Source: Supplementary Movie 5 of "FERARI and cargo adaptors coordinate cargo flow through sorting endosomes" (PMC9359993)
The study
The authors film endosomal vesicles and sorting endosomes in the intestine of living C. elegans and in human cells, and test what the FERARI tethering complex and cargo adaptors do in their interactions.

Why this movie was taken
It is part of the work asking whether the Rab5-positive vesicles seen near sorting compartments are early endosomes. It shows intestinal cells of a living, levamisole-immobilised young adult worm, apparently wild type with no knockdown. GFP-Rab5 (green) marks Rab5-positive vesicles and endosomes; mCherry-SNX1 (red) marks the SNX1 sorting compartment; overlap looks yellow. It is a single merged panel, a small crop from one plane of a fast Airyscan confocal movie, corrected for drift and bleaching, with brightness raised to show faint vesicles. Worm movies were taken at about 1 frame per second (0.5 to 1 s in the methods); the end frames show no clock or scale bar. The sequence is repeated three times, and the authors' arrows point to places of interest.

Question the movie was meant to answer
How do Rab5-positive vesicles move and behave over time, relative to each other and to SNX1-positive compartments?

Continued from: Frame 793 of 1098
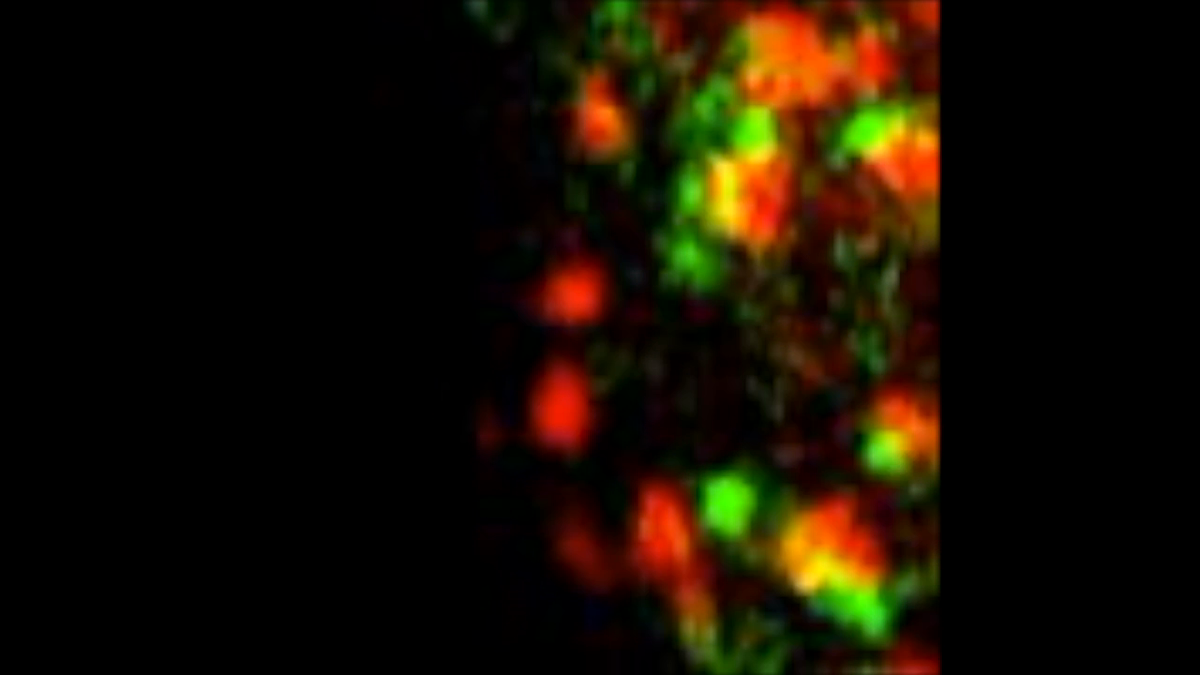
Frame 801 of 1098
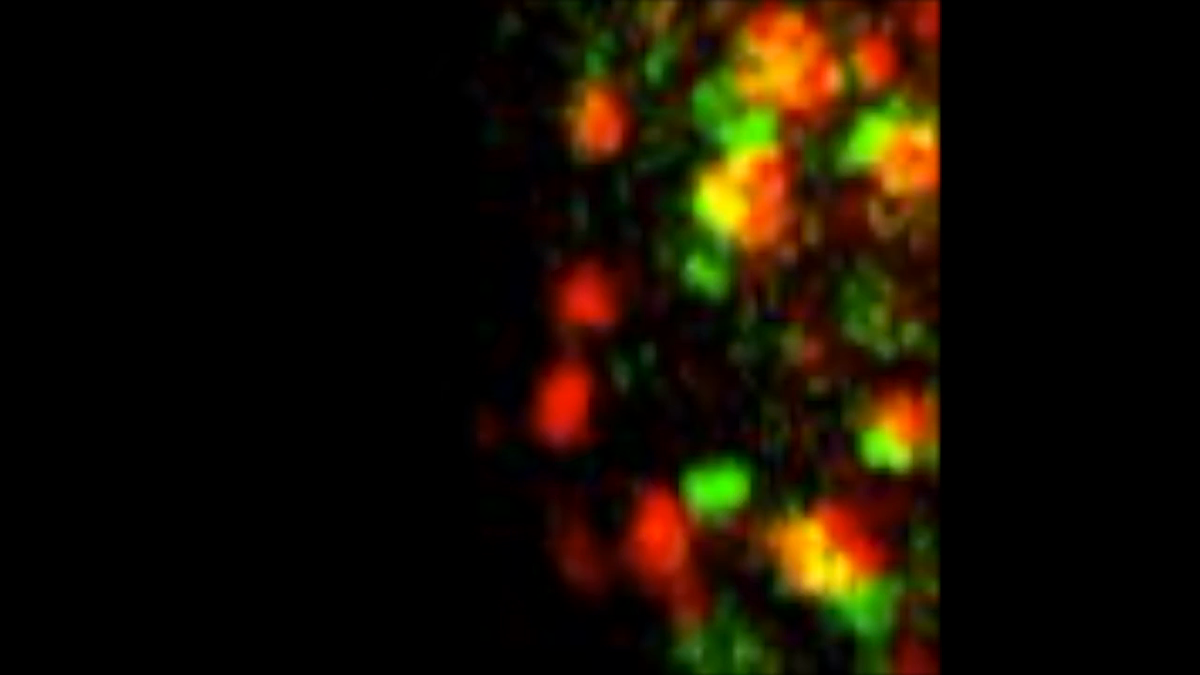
In this replay, the upper mixed endosome loses the faint Rab5 strip beside it quickly, then changes shape more slowly. Within a few frames the dark line disappears, the strip dims and the overlap zone spreads inward across the endosome. Only afterwards does the overlap zone gather at the outer flank and bulge toward the strip's former place, keeping a thin Rab5 rim. Fusion could supply that membrane, but the brief inward spread suggests the whole endosome rearranged or turned, so the bulge I noted on the first pass is weaker evidence for uptake. The Rab5 body below stays separate and compact. Another faint Rab5 vesicle above rounds up against the endosome's bright cap, probably docked, without visible merging.

The large Rab5 body tilts toward its SNX1 neighbour, then widens along its shoulder without mixing. The lower mixed endosome's Rab5 lobe first spreads into an arc, then narrows and fades as strong overlap appears, so domain rearrangement fits better than steady maturation.

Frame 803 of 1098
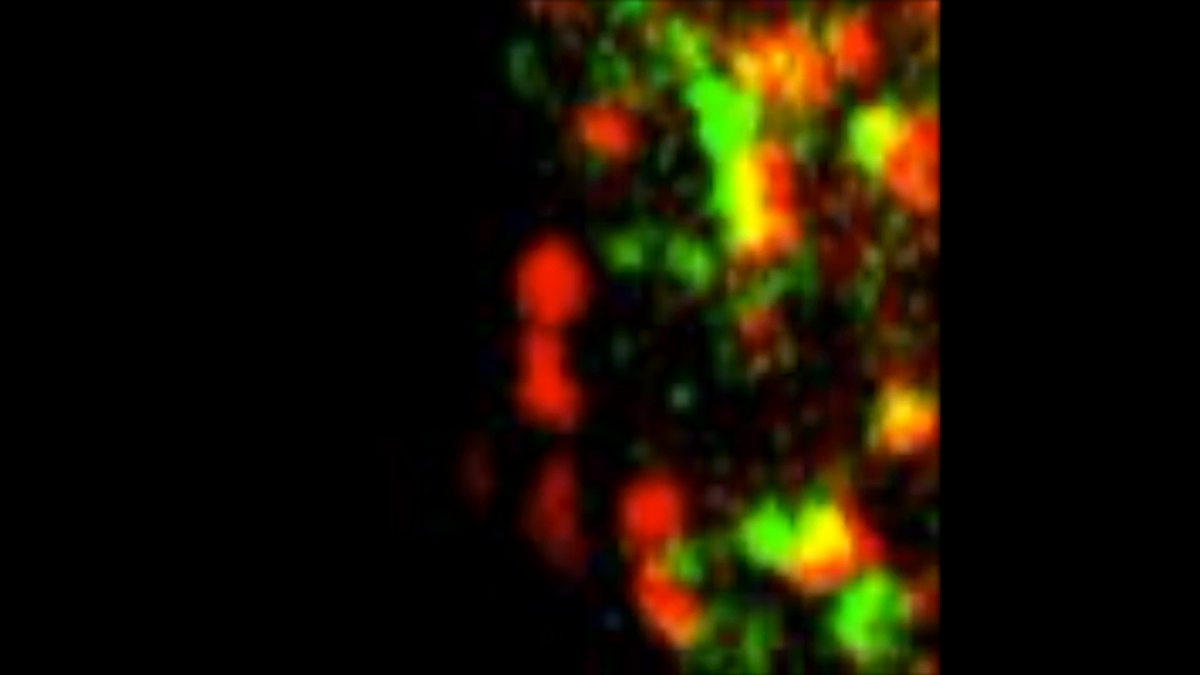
The endosomes did not make this jump: every organelle changes place at once and the opening arrangement returns, so this is the third showing of the same recording. It contains no new fusion, docking or transport, and what follows cannot count as independent evidence.

Comparing the true end with this start adds one point about maturation. The endosome at the deep edge, above the lower mixed endosome, starts with its Rab5 and SNX1 signals largely overlapping, yet ends with a distinct Rab5 lobe beside SNX1-rich membrane. The lower mixed endosome has a Rab5 lobe on its outer flank at both times, although the large Rab5 body on its other side has left. Rab5 membrane therefore shows no shared drift toward SNX1 identity. Slower conversion, or maturation in endosomes outside this plane, remains possible. Reversible contacts and rearranging domains still explain most of the changing overlap.

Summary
These intestinal cells show one Rab5 vesicle behaving like an early endosome. In other work, Rab5 and the CORVET tether promote fusion between early endosomes (PMC5651818), and SNX1 shapes the carriers that leave sorting endosomes. Frames 211 to 506 hold the whole sequence, which replays from 507 and 803. Each original image lasts about three file frames, so the 99 images cover roughly 50 to 100 seconds.

Two faint Rab5 vesicles met beside a border SNX1 compartment and most likely fused (223–233). The brighter product slid along the SNX1 pair for about 9 to 18 seconds (253–305), let go, and kept returning (to 427). It then stretched toward the large Rab5 body and became a lobe on it (431–437), which blended in (by 445). The large body left the lower mixed endosome (by 251) and alternated between that endosome and an SNX1 neighbour until the end. Mixed endosomes gained and lost overlap (479–505), partly in a step when the whole field shifted (497). Tethers and motors probably drove the movements, but neither was imaged.

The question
The movie answers it with three events in one lineage: vesicle–vesicle fusion, kiss-and-run on SNX1 compartments, and fusion with a larger endosome. Fusion is supported by two objects becoming one, Rab5 signals that roughly add up, and loss of the separate vesicles (223–233; 431–445). Resolution leaves very tight docking possible. The second target carries Rab5 and touches SNX1, so it is probably a sorting endosome.

The same vesicle left the border SNX1 compartments with strong Rab5, and they gained none lastingly (by 319). Contact alone therefore does not commit it to fuse. Without labelled cargo, a brief pore during kiss-and-run cannot be excluded. This supports calling these vesicles early endosomes, but it is one lineage, and the replays add no independent evidence.

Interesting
First, one vesicle was released by SNX1 compartments yet was taken up where Rab5 was abundant (253–305 against 431–445). The partner's Rab5 and its tethers may decide between release and fusion. I am fairly confident of the different outcomes, not the cause. Depleting CORVET, and separately FERARI, and scoring both kinds of contact would test it.

Second, the large Rab5 body dimmed and gained an SNX1 tinge just after touching its SNX1 neighbour (397–401), then recovered its Rab5 quickly (403), before the small vesicle reached it. This could be brief SNX1 capture, reversible Rab5 binding or local movement in depth. Confidence is low. Fast volumetric imaging with a PI3P probe and a constant membrane marker would separate these.

Third, the upper and lower mixed endosomes reversibly rearranged their Rab5 and SNX1 regions (479–505). These could be mobile domains on one membrane or organelles sliding past each other. I am moderately sure of the changes before the field shift, less so after it. Correlative electron microscopy would show continuity, and photoactivating a membrane protein in one region would test exchange.

